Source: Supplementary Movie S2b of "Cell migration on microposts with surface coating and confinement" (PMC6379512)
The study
The authors culture MC3T3-E1 osteoblastic cells on arrays of tiny silicone (PDMS) posts and test how the fibronectin coating, the gap between posts and an added top cover affect cell shape and migration.

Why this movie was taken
It is one of a pair filmed with a cover over the posts; here the cover should be 10 µm above them (20 µm in the companion movie). Fibronectin coats all surfaces. Posts are 3 µm in diameter, in a hexagonal array, with edge-to-edge gaps most likely of 5 µm (about 8 µm centre to centre). The view appears to be transmitted light from above, without a fluorescent marker; posts look like dark round spots. The blue line is most likely the path of one manually tracked cell, drawn on the images as the movie runs. The methods give one image per minute for 6 h, but the movie has 86 frames, so its real frame interval is uncertain. No clock or scale bar is visible.

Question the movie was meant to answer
How does a cell move and change shape among the posts under this cover, and where does it go over time?

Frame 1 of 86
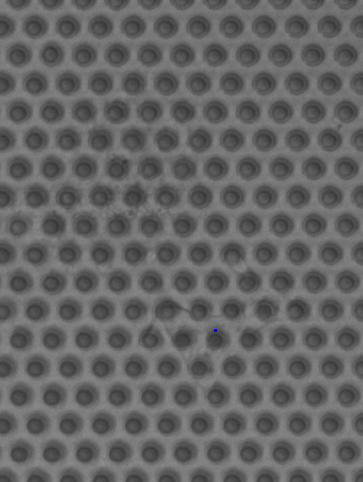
An MC3T3-E1 osteoblastic cell is spread among the posts, bridging several of them instead of sitting in a single gap. The cell is thin and unlabelled, so only slight differences in refraction reveal it. Apart from the repeating post pattern, its outline can still be followed: a roughly triangular body encloses several posts, which look darker there, and arms reach out to posts on different sides, together spanning about 43 µm if the spacing is 8 µm. The edges between arms are straight or bowed inward, which suggests the cell is already attached at its tips and under tension. Granular material a few rows away is separated from this outline by a clear gap, so it is probably a second cell or cell residue.

In adherent cells like these, integrins grip fibronectin and link it to actin; actin polymerization pushes the front out, while myosin II contraction pulls the body forward and releases the rear. Here fibronectin coats every surface, so the cell could hold post tops, side walls, floor or cover, and this top view can't say which. The nucleus, the stiffest large organelle, is probably wider than the roughly 5 µm gaps and may have to deform if it sinks between posts. The cover, probably 10 µm above, limits upward room. The track is still a single point, so the cell's direction and persistence remain to be seen.

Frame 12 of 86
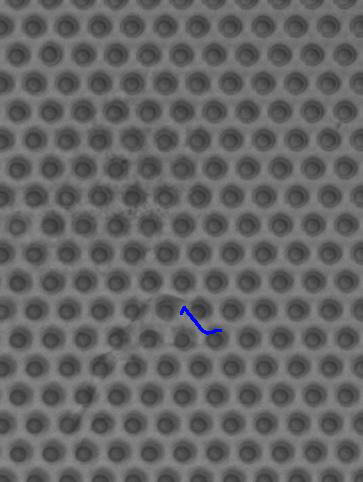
The cell is resolving a contest between several protrusions in favour of one. It first probes different directions, with a short process toward posts below the body, then a long, taut edge running diagonally past it. By the current frame the arms on the far side have withdrawn or become too faint to see, while a slender process reaches several posts down and to the left, about 35 µm if the spacing is 8 µm. It follows a close-packed row of posts, which probably offers a series of fibronectin footholds.

The tracked body lags: it creeps at first, jumps diagonally around frames 7–10, then begins to turn toward the surviving process. Its net shift is only about 10 µm. This fits actin-driven extension followed by myosin II contraction and release of opposing adhesions, though neither is labelled. These rearrangements support the earlier reading of the strands as cell edges under tension. The granular patch stays put, so it is probably separate from this cell.

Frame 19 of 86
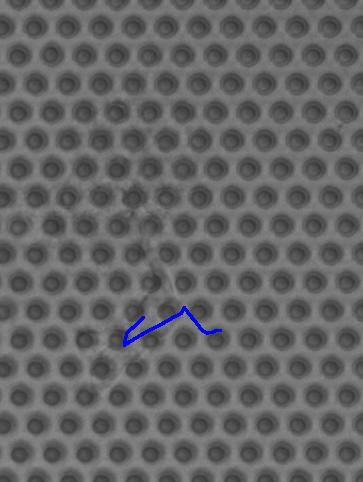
The cell first follows its long lower-left process, then reverses, so the contest described earlier was only briefly settled. The tracked body advances about 17 µm along that side by around frame 16, assuming 8 µm post spacing, the fastest run so far. This fits myosin II pulling the body toward well-anchored forward adhesions. Meanwhile the front forks and broadens, its lower branch holding two neighbouring posts in frames 14–17, but doesn't carry the body further.

From frame 13 a second arm appears on the opposite, upper side, and by frame 19 it is a straight, taut process several posts long. As it lengthens, the lower process lets go of those two posts and shortens by a row or two, and the body turns back about 8 µm, more slowly than it came. Probably the lower adhesions weakened while Rac-driven actin assembly shifted to the upper arm. The cell is now stretched between two ends, with the upper one gaining. The arm's tip already lies over the lower part of the granular patch without stopping at its margin, but a top view can't show whether it touches the patch or passes above or below it.

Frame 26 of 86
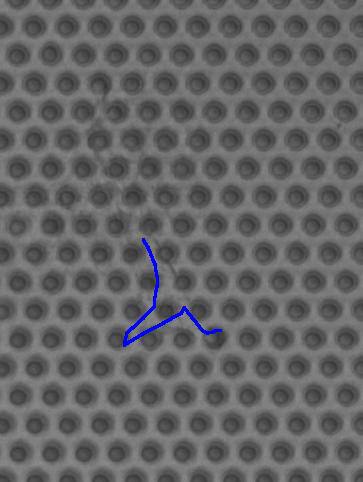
The upper arm has won: the cell commits its body to it and drops the opposite end. The lower-left end throws out one last sideways process of about 18 µm in frames 20–22, shrinks to a small remnant around one post by frame 23 and is gone from frame 24, probably as its integrin adhesions let go and myosin II drew it in. The tracked body advances on every frame, about 20 µm overall (assuming 8 µm spacing), but is already moving before that end clears, so release wasn't a sudden trigger.

The upper arm is continuous with the body and lengthens by about 25 µm, crossing the granular patch without a stall. The patch keeps its place, so this is a cell passing over or under a stationary neighbour or residue, and any contact there does not stop it.

The rear is not simply trailing. From frame 23 short processes reach out on its right side, and by frame 26 one has lengthened and grips a post near the starting point, so a new opposing foot is forming while the front advances. The tracked body shows no visible pause between posts, so nuclear squeezing isn't evidently limiting it here.

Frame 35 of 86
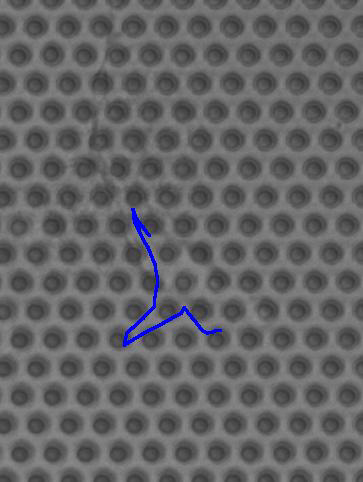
The cell is stretched from two ends until one of them snaps back. The rear foot grows into a long process running down and to the right past the starting point, ending in a ruffled tip about 50 µm from the tracked point at frame 31. The upper arm also lengthens, by about 18 µm over the interval, so the cell measures roughly 95 µm tip to tip at frame 31, assuming 8 µm spacing.

Between frames 32 and 33 the lower-right process pulls in by about 18 µm, and in the same frame the part of the cell beside it turns from a thin film around the posts into a broad, bright, dark-edged body about 37 µm long. Probably the tail's adhesions failed under myosin II tension and its contents bunched up into a thicker body. Abrupt retraction of a narrow trailing end is typical of fibroblasts (PMC10881163), but the upper arm keeps extending and the body doesn't run after it, so this release has not yet produced forward movement.

The tracked point advances about 8 µm by frame 29, then slips back about 7 µm by frame 35, into the near end of the thickened body. That slip may partly reflect where the body became easiest to mark instead of a true reversal.

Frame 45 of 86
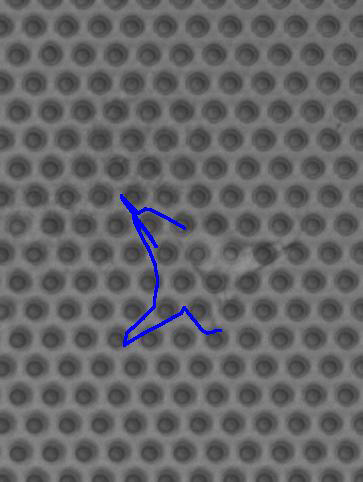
The cell gives up its long upper arm, and only afterwards sends new processes out on the opposite side. The arm reaches its greatest length at frames 35–36, shortens from frame 37, is bunched around one post at frame 38 and is reduced to thin fibres by frames 40–42. The other end also draws in by about 12 µm at frame 37, so contraction first acts on both ends and the body becomes a compact, bright, dark-edged mass.

That mass ends bluntly on its lower-right side, ruffles there around frames 40–41, and from frames 42–43 sends out two narrow processes: one down to a nearby post and one to the right, which is long and taut by frame 45. The order fits retraction-induced spreading, known from fibroblasts, where releasing one end frees membrane and actin for the other.

The body itself moves only about 10 µm toward the new processes between frames 38 and 45, assuming 8 µm spacing. The tracked point is a poor guide here: it jumps about 15 µm toward the collapsing arm at frame 38, although the body barely shifts and not in that direction, then returns about 17 µm by frame 45. The granular patch stays in place as the arm withdraws across it, which confirms that it is not part of this cell.

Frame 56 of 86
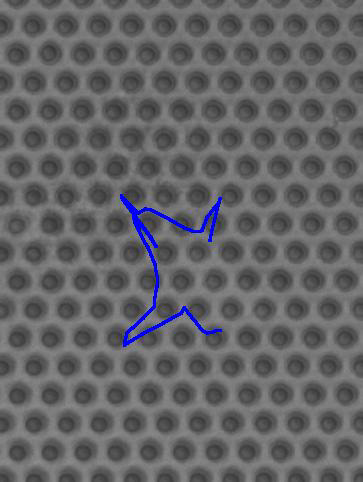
The cell loses its new right-hand process, and its body then leaves the level of the posts that are in focus. The process is longest at frame 46, about 32 µm from the body's centre, and pulls back at frame 47, leaving its tip on one post, joined to the body by a straight retraction fibre until about frame 50. Its adhesion at that post evidently outlasted the process.

At frame 48 the body abruptly loses its sharp, dark edges and becomes a smooth, blurred shape that fades over the next frames, while the posts stay equally sharp. The focus therefore has not drifted; the cell has changed height, flattened, or both. It probably shifted its grip to another surface, either the cover or the floor between the posts, but the view can't tell which.

The blurred body keeps moving. A faint broad process extends to its lower right from frame 48, and the body shifts roughly 10 µm downward by frame 56, assuming 8 µm spacing. The tracked point instead goes about 9 µm upward by frame 52 and back about 11 µm by frame 54, staying on the body's trailing edge, so its apparent wandering is not the movement of the whole cell. The granular patch remains where it was.

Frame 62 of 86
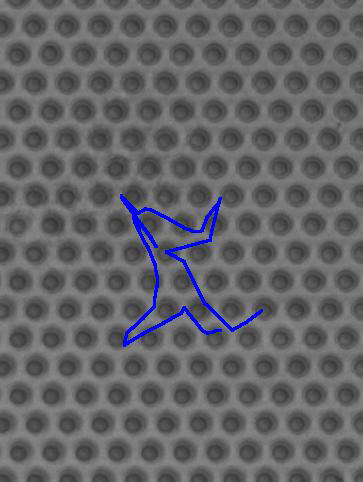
The cell, still blurred below or above the focused level of the posts, moves on down and to the right behind a broad new front. A wide, faint process grows rightward from the body and by frame 61 runs out of view, more than 25 µm from the body's centre. A shorter process points down from frame 58, about 16 µm long at frame 60, and a wedge trails to the left. The body's centre shifts about 14 µm in the same direction as the large process, assuming 8 µm spacing, which fits traction from adhesions under that front.

These processes are broader and smoother than the thin arms the cell made at post level, and they are not visibly deflected by single posts. Blurring hides fine detail, but a cell gripping a continuous flat surface, the cover or the floor, would be expected to look like this.

The tracked point overstates the motion. It jumps about 11 µm at frame 57 while the body moves about 2 µm, then covers roughly 20 µm in frames 59–60 and comes within about 4 µm of its starting point. The body's centre is then about 10 µm from where it began, so the long route has still given little net displacement.

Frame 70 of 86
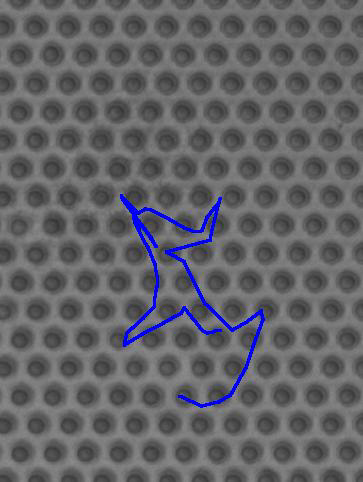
The cell abandons its right-hand front, draws itself together and heads left. The broad rightward process thins over frames 65–67 and is gone by frame 68. Meanwhile the body moves left and slightly down, about 25 µm by frame 70 (assuming 8 µm spacing), into rows its body had hardly covered before. Around frames 67–69 it is compact, about twice as bright as before and slightly sharper edged, probably because losing the process let it thicken. A faint process points down and left from frame 67, the side to which it is moving, so the new heading again follows a change of front.

The tracked point runs down and then curves left, along the body's lower-right margin. It therefore follows the trailing side for much of this run, and its smooth arc should not be read as one front steering gradually; the body turned by losing one process and gaining another.

If the 86 frames span the full 6 h, the body averages about 45 µm/h here, close to the roughly 37 µm/h reported for the same cell type between facing post arrays 10 µm apart (PMC9061871). The granular patch stays behind. Sharp-edged processes also enter at the lower right, probably from another cell at post level.

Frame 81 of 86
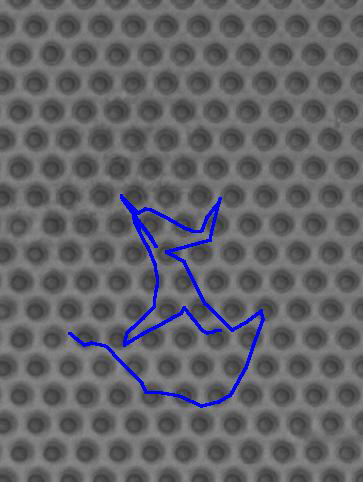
The cell finishes its leftward move, then stops and spreads. The body's centre advances about 12 µm by frame 75, assuming 8 µm spacing, and after that shifts by no more than about 2 µm. As it slows it loses the compact look and becomes a long, faint shape, probably flattening. Faint processes fan out up and to the left, a straight lower edge lines up along one row of posts, and a thin margin trails toward the lower right. Pulling from several sides at once would hold the body in place, which fits the stop better than a lack of protrusion.

The tracked point suggests more movement than the body makes. It runs fastest diagonally upward to frame 74 (about 13 µm over two frames), slows to barely 1 µm between frames 77 and 79, then edges up and left along the body's upper-left end. It passes close to where it turned back around frame 16 and goes about 14 µm beyond, so that spot was probably not a physical or adhesive barrier.

The cell remains blurred, whereas a second cell's processes at the lower right stay sharp, so the two probably lie at different heights. The granular patch is still in place well above.

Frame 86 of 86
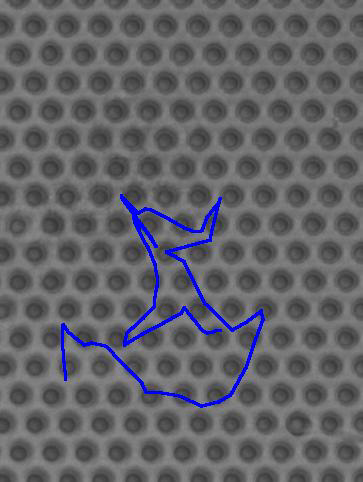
The cell stays where it is, spread and nearly stationary. The tracked point goes about 3 µm further up and left at frame 82 and then roughly 14 µm down by frame 86 (assuming 8 µm spacing), but the body's centre shifts by only 2–3 µm. Its straight lower edge stays on the same row of posts and the faint processes toward the upper left persist. The sharp final turn is therefore most likely a change in where the blurred body was marked, and no new front explains it. The cell is probably still held by adhesions on several sides.

The track ends about 40 µm from its start after roughly 270 µm of path; the body's centre ends about 30 µm from where it began. Either way persistence is low. Fibronectin on every surface offers no obvious single direction to follow, and repeated repolarization fits that; this movie alone can't separate the cover's effect.

At the lower right the second cell's process is sharp and its tip wraps around a post, in the same way as the first cell's arms when they were at post level. The thin trailing margin of the tracked cell points toward it, but contact isn't resolved.

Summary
The osteoblastic cell moves among the posts by setting up competing ends. Typically, actin assembly extends a process, integrins anchor it to fibronectin, and myosin II pulls the body forward while other adhesions release; none of these molecules is labelled here. A lower-left process leads until about frame 16, then loses to an upper arm that crosses a stationary granular patch. By frame 31 the cell is stretched about 95 µm between this arm and a lower-right tail (assuming 8 µm post spacing). The tail snaps back at frame 33 and the body thickens; the arm collapses over frames 37–42, and new processes follow on the other side. At frame 48 the body abruptly blurs while the posts stay sharp, so it changed height or flattened. It then moves down and right behind broad processes (to frame 62), left to frame 75, and stays spread and nearly still to the end. The track is about 270 µm long for 40 µm of net displacement; the body's own net shift is about 30 µm.

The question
The movie answers this in large part. To frame 47 the cell makes long, thin, taut processes that hold single posts, often at two opposing ends. After frame 48 it is blurred but still visible, with broader, smoother processes. Its route has low persistence: up, back, down past the start, then left. The drawn track is only a rough guide, because several of its jumps (frames 38 and 57) and its last turn (frames 82–86) have no matching body movement. Speed is uncertain: 86 frames over 6 h would give about 45 µm/h along the track. One cell seen from above can't show the cover's effect, which surface it grips or whether its nucleus deforms.

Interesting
First, the tail snaps back and the body thickens in a single frame (32 to 33), yet the opposite arm later collapses instead of pulling the body along. Adhesions may have failed under tension before the arm's grip could bear it. Confidence is high for the event, low for the cause. Cutting one end by laser while imaging F-actin and a tension probe would test it.

Second, new processes appear on one side only after the arm on the other has collapsed (frames 37–45). Released membrane and actin, or falling membrane tension, may let one end grow at another's expense. Confidence is moderate for the order, low for the cause. Labelled paxillin, with forces read from post bending if the posts are compliant enough, would show whether adhesions released first.

Third, the cell leaves the focused level at frame 48, and its processes become broad and smooth. It may have moved its grip from the posts to the cover or floor, changing from thin post-to-post arms to a flatter way of crawling. Confidence is high that focus did not drift, low for which surface. Confocal stacks of a membrane and nuclear label would locate it and show whether the granular patch is a living second cell.

